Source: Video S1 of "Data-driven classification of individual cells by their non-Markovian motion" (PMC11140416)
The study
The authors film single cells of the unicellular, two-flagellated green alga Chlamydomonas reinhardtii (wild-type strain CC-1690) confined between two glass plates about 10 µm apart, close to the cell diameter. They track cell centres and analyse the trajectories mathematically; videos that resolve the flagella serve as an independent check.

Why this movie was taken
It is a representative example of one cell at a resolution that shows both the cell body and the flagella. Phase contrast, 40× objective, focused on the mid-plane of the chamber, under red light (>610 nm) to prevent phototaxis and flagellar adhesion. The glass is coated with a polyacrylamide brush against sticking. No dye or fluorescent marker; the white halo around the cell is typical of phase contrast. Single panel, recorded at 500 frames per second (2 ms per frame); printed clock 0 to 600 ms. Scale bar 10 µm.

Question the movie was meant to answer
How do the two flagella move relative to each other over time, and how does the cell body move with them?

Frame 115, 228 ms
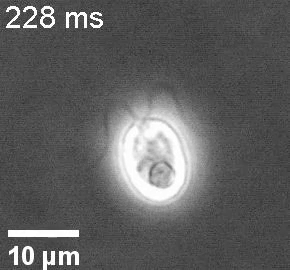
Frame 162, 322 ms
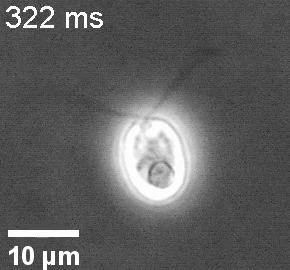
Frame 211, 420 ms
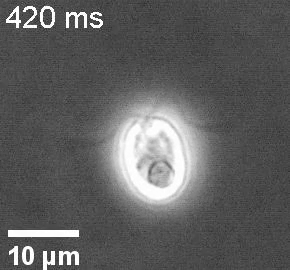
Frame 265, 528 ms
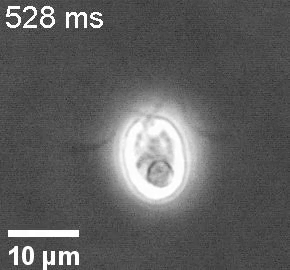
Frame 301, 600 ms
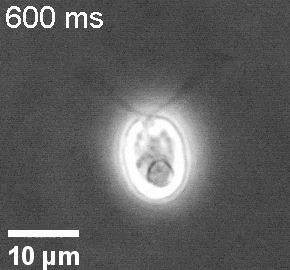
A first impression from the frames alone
One complete phase slip interrupts an otherwise locked breaststroke in a wall-confined cell. Seen: the flank-side flagellum stands out sideways in nearly the same pose at 342, 360, 376 and 394 ms. At those times its front-arch partner is unfolding, fully folded, ending its sweep, and in mid-sweep. The notes, which used more frames, count four flank-side beats against three. The pair is a symmetric V again by 410 ms. Established: slips by trans are described in pipette-held cells. The background does not mention slips, and here one occurs spontaneously between close walls without a pipette. It is the clearest event in the movie and could matter to a trajectory analysis, because it perturbs body orientation. Its trigger is unknown.

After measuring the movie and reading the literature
One flagellum squeezes in an extra beat
In one squeezed, otherwise synchronously rowing green alga, one flagellum speeds up by about a quarter for some 60-70 milliseconds, gains exactly one beat on its partner and falls back into step, an event the authors' own video caption already calls a phase slip.

Chlamydomonas swims by a breaststroke of two unequal flagella, and it is known that now and then one gains a beat on the other. The first reader proposed one such slip at about 330-400 ms.

What could not be tested comes first: why it happened, and which flagellum is cis or trans. This is one event in one cell. The only other movie, a wobbler, has no locked breaststroke and cannot repeat it.

The event is there. With the background subtracted, both flagella are visible throughout. They fold together at about 316 ms. The left then folds at about 336, 355, 370, 386 and 405 ms, the right at about 338, 360, 381 and 404 ms: five cycles against four. After registering frames to the body, the phase difference is 0.00 ± 0.03 cycle before and 0.99-1.00 ± 0.02 after, and passes one half at 364-366 ms. The left runs at 46.8, 58.5 and 47.2 Hz before, during and after; the right at 47.8, 46.7 and 47.3 Hz. The left waveform alone departs from its normal form, and the body axis rocks more than in any of 189 overlapping locked windows (SD 2.6° against at most 1.68°).

Some measurements went the other way. An automated fold count missed the left fold at 355 ms, though it is plain to the eye. Unregistered phases gave a step of only 0.75 cycle. The phase begins to drift slightly before 330 ms. And turning is slower after the slip (27.1 against 38.6 °/s, offset -3.1°), so I do not claim an unchanged course; nor can one event show that the slip caused it.

The observation is therefore an ordinary phase slip. That the fast flagellum is trans, and that the slip was spontaneous, is inferred by analogy.

It is also already reported. The caption of Video S1 states a phase slip at about 330-390 ms, repeated in both supplements; the figures do not show it. The confined setting is not new: PMC8758135, same strain and chamber height, describes synchronous beating interrupted by intermittent phase slips. The kinetics match pipette-held cells, and slips with rocking in free swimmers are cited there too (PMC3973360). What remains is a set of numbers for one event. Low interest.

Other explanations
1) Frame artefact or misidentified flagellum: test run; no repeated or near-identical frames, right flagellum folds every 20-24 ms across the event, both followed in every frame; about 1%. 2) Drift of the phase template as the cell turns: test run; after body registration the step is a full cycle, so it was the earlier 0.75 that was distorted; below 1%. 3) Right flagellum slows or misses a beat: 46.7 Hz in the slip, unchanged; below 1%. 4) Switch to the wobbler/asynchronous gait: relocked to the end, post-slip phase SD 0.02 cycle; about 1%. 5) Wall contact, calcium or steering response as the trigger of the slip: cannot be tested here; the lower turning rate afterwards is weakly for it or may be unrelated gradual turning; about 10%, and it would be a cause of the slip, not an alternative to it.

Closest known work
PMC11140416 (source, opened): same movie, event and times; lacks the measurements. PMC8758135 (opened, passages): same strain in 10 µm chambers; confined synchronous breaststroke 'interrupted by intermittent phase slips' (its Video 1), so slips between walls without a pipette are in print. PMC3973360 (opened, passages): pipette-held wild type; trans about 30% faster with attenuated waveform for whole beats, cis unaffected; also cites slips in free-swimming cells without stimulus, with slight rocking and no altered course. Differs here: walls, cis/trans unknown, +25%, n = 1, turning rate lower afterwards. PMC7616080 (abstract only): ptx1 antiphase state. Left as new: only numbers for this one event.

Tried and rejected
PCA on unfiltered intensity failed for both flagella (the left missed a beat near 120 ms, the right was lost after about 120 ms); discarded. Band-passed PCA in camera coordinates gave only a 0.75-cycle step and a false pre-slip drift of about 0.3 cycle; replaced by body-registered phases. Fold-template matching works only mid-movie; its left count missed the 355 ms fold and gave a 32 ms gap there, so taken alone it would deny the extra beat; the fold is visible in a check (frames 178-179). The statement that the course is unchanged was withdrawn after a check. No beat-by-beat phases were extracted from the wobbler.

